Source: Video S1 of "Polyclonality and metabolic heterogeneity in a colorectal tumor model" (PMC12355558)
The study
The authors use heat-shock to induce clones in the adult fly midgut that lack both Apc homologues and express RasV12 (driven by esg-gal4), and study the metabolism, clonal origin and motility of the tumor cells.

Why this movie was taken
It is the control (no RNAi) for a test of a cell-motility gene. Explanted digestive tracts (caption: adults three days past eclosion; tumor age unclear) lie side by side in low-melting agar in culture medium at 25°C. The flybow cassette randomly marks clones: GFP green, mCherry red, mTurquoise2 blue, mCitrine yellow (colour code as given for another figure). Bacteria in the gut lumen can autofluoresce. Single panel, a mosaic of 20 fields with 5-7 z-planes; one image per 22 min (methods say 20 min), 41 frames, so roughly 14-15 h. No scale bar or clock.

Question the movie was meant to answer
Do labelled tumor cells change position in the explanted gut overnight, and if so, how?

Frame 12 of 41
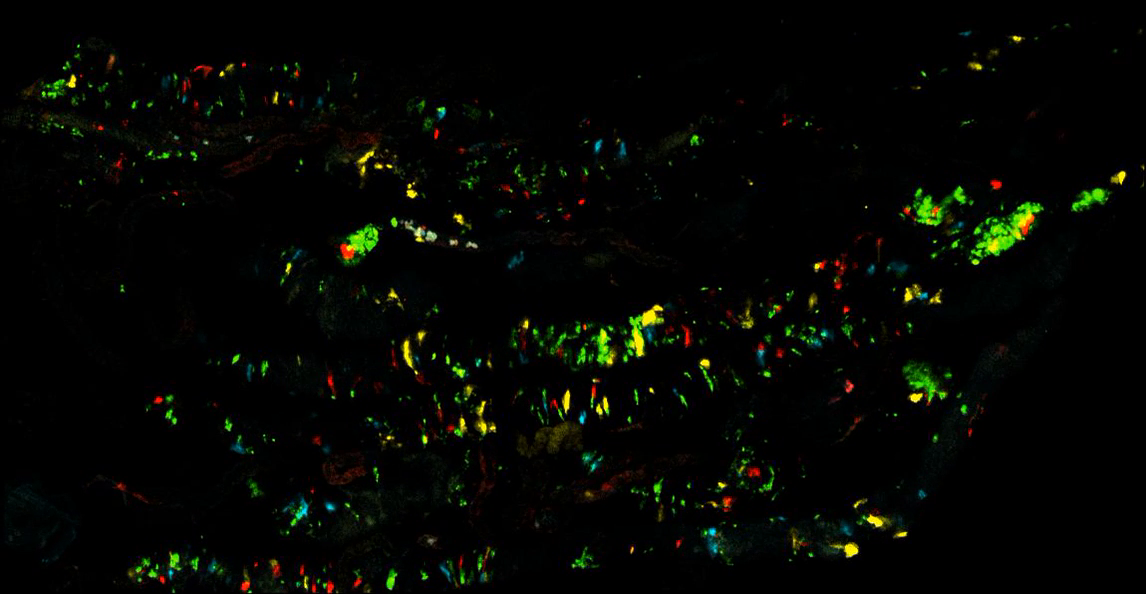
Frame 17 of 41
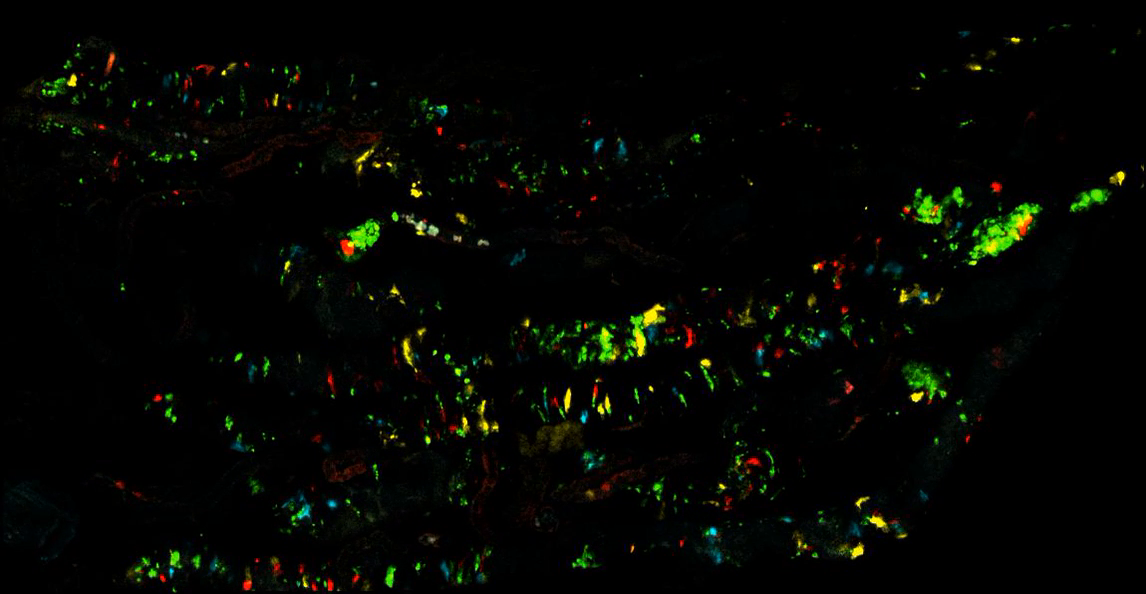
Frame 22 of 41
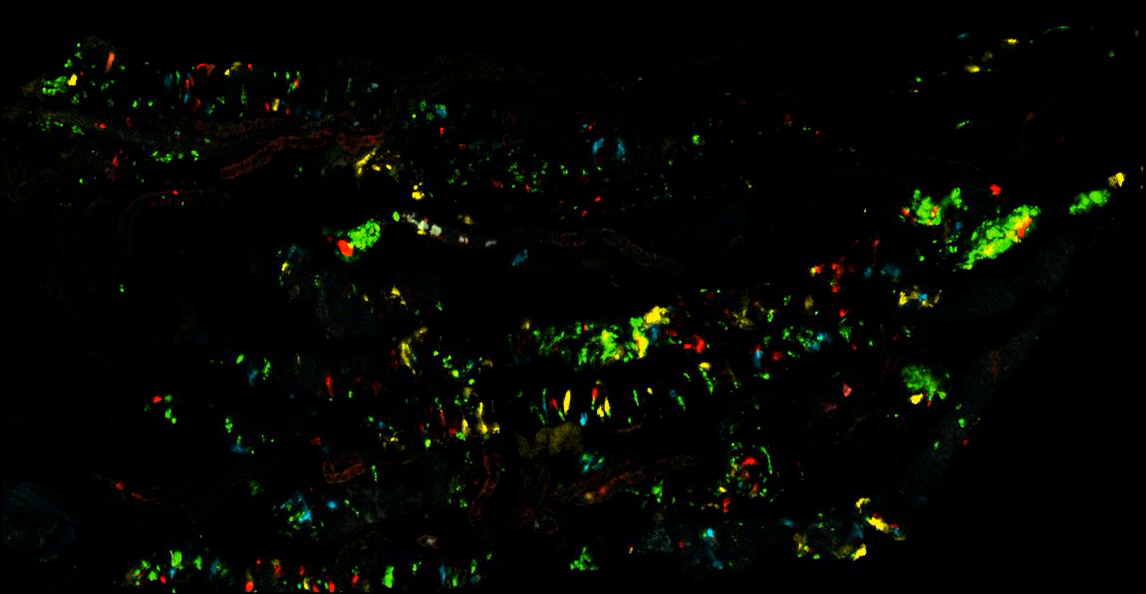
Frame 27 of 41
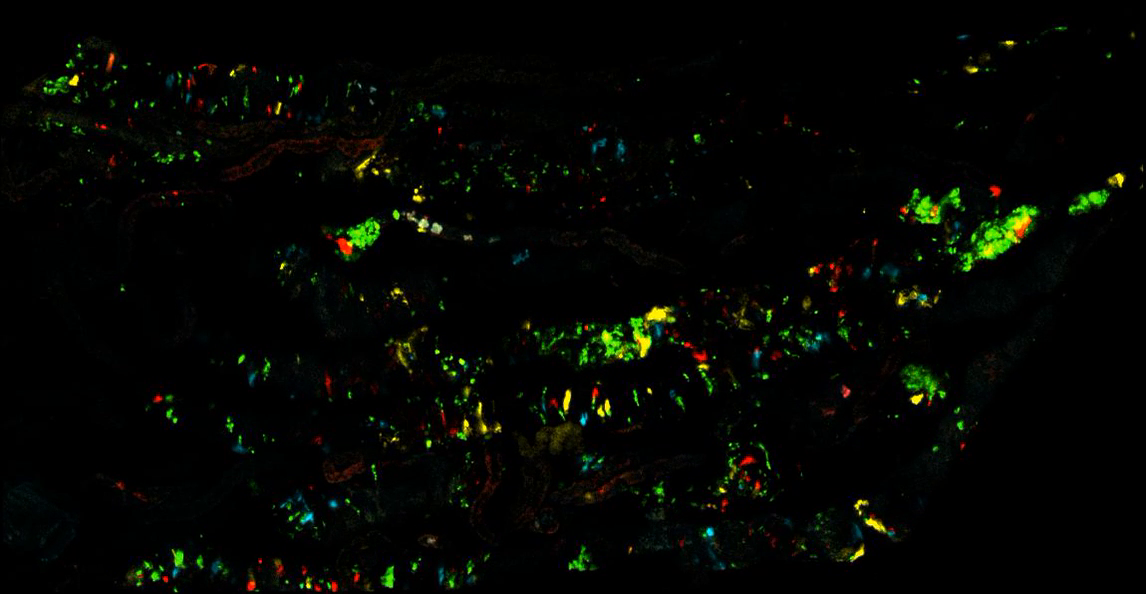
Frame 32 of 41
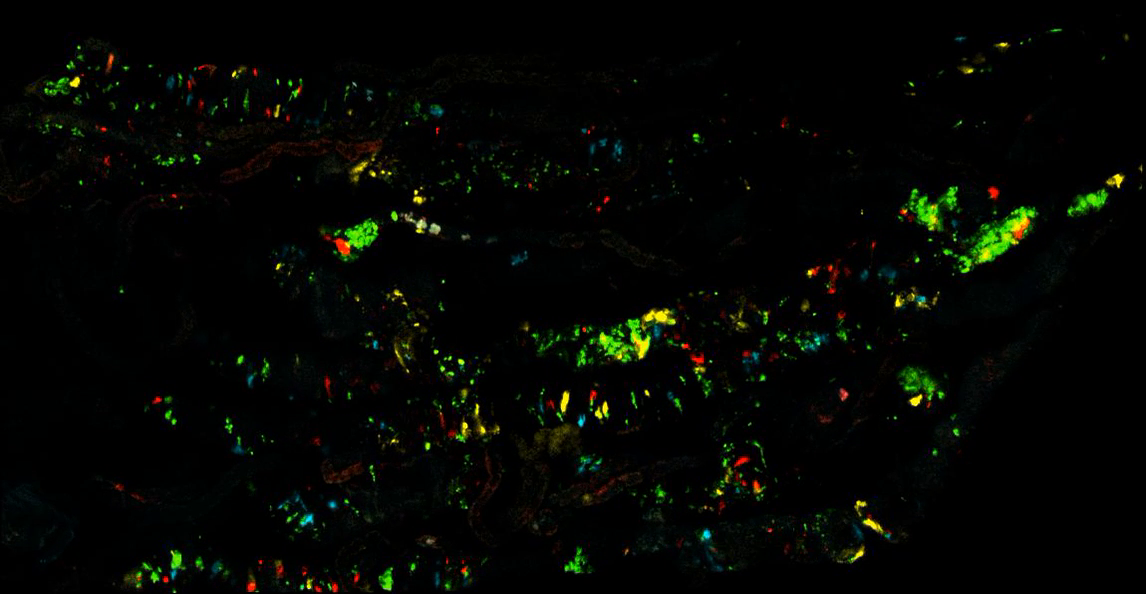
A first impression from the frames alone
An mCherry-positive cell moves in a single burst, leaving an attached rear and a thin trail. Seen: the cell goes from an upright arc to a forked shape. Its bright body then moves away from nearly stationary mCitrine-positive neighbours, leaving a fixed foot and a thin broken trail, and it stalls beside a small mCitrine-positive cell. Known: in damaged guts, midgut stem cells move by Arp2/3-dependent protrusion. Inference: a fixed rear with a stretched tail fits contraction-driven movement with slow rear release, and the stop beside another labelled cell could be contact arrest. The main alternative is local wall bending, because a small GFP-positive body travels with it and a fainter mCherry-positive cell creeps the same way.

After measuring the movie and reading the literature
A tumor clone swings over, leaving a stub
In a cultured fly gut, one red-labelled tumor object, probably several cells, swung away from a stub that stayed put, with one green speck alongside, and its link thinned away; whether it crawled or was carried by tissue cannot be told.

What cannot be tested comes first. The film is a projection without muscle, membrane or force markers, so it cannot show whether this object moved itself or was carried. One clear event is described, in one film.

That event is real. Beside the mCitrine cells, a bright mCherry object changes from an upright arc to a fork, and its body then moves away from a stub that stays within about two pixels of one point. The strand between them thins steadily and is gone by frame 37, while total red signal stays within 20-25k, so body and stub look like parts of one object. It moves fastest in frames 17-26, about 3.3 hours.

Two parts of the first description need narrowing. There was an earlier shift of about 13 pixels in frames 1-5, shared in part by neighbours, so this is not a single burst. And the object is probably a small clone: Figure 6F shows clones of six to ten cells at this size, although the scale here is inferred.

The neighbours give mixed evidence. One green dot swings with the body around the stub, roughly 85 degrees to the body's 110, at fairly constant spacing. This suits a strip of tissue tipping over, but also an attached neighbour being towed. All 18 other tracked peaks within 60 pixels, the stub included, moved at most 6.1 pixels against the body's 23-24. Broad bending of the wall is therefore excluded; only a very local fold remains possible.

The wider films are mixed too. Of fast control objects, 38 of 60 move in their nearest neighbour's direction, against 14 of 60 for random partners, so tissue carries many of them. Yet 27 of 60 share little of their motion with that neighbour, and only 13 of 59 do in the Arpc2 knockdown. With one film each and sparse neighbours, this is no test, but it leans towards some Arp2/3-dependent movement. Against that, one yellow object in the knockdown film also separates into a near-fixed and a moving part joined by a thinning thread.

The authors name peristalsis, shedding into the lumen and true displacement as possible causes; their Figure 7 pools tracks and does not show this event, nor does Figure S9. The nearest known result is stem-cell migration after damage, with a front protrusion and later rear retraction; no protrusion is resolved here. My estimate: very local passive displacement with tearing 45%, active movement 25%, shedding or fragmentation 20%, the rest projection or artefact. Contraction-driven movement and contact arrest remain untested.

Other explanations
1) Active movement of a cell or clone with slow rear release, as proposed: about 25%. For: fixed foot, thinning link, fast phase, 18 of 18 peaks still, more independent fast tracks in control than in Arpc2 RNAi (27/60 vs 13/59). Against: co-moving dot (it may simply be towed), earlier shared shift, no front protrusion resolved, one look-alike in Arpc2 RNAi. Contraction untested. Contact arrest untested: movement slows as the gap to the mCitrine cell closes (13 px f21, 5 px f25, 3 px f27), but that cell is flattening and fading.
2) Shedding or fragmentation of part of the clone into the lumen: about 20%. For: other labelled cells fragment; delamination is a mode the authors name. Against: red signal remains bright.
3) Two red objects at different depths separating in projection: about 7%. Against: continuous fork, strong early link, fairly steady summed signal; no z-stack to test.
4) Stage, stitching or splice artefact: under 3%; 18 of 18 peaks did not jump.

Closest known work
Nearest: PMC8660829 (opened, passages): midgut stem cells after damage extend a lamellipodium, move the body, then retract the trailing edge; reduced by Arp3 or Rac1 RNAi and by blebbistatin. Same: rear follows the body. Differs: resolved single cells with a front protrusion; no lasting stub described in the passages read.
PMC7366633 (opened, passages): RasV12 midgut cells leave by blebbing ex vivo. Differs: exit through muscle.
PMC6277200 (opened, passages): apical extrusion of enterocytes, with nuclear recoil; gut contractions blurred most films. Close to the shedding rival.
PMC9578704 (opened, passages): uncontrolled peristalsis can tear explant epithelium; progenitors become motile after SDS damage. Close to both main readings.
PMC6534551: search listing only.
Left as new: one stub-and-link separation with a co-moving dot, in an Apc/RasV12 explant. A descriptive case, not a mechanism.

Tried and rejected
Drift and repeated frames: rejected. Wall-wide bending during f17-25: rejected, 18 of 18 peaks moved <=6.1 px. My earlier argument that the mCitrine cell flattens before contact is weak and withdrawn as support: height falls 9 to 7 px (f15-21) at a gap of 13-15 px, but that is 2 px at a threshold while its signal drops 13.2k to 12.4k. My earlier statement that tissue deformation dominates displacement is withdrawn: 27 of 60 fast control tracks are largely independent. A check had an identity bug; a check could count peaks of one object as neighbours, so a check replaces both. No calibrated speed: no scale bar.

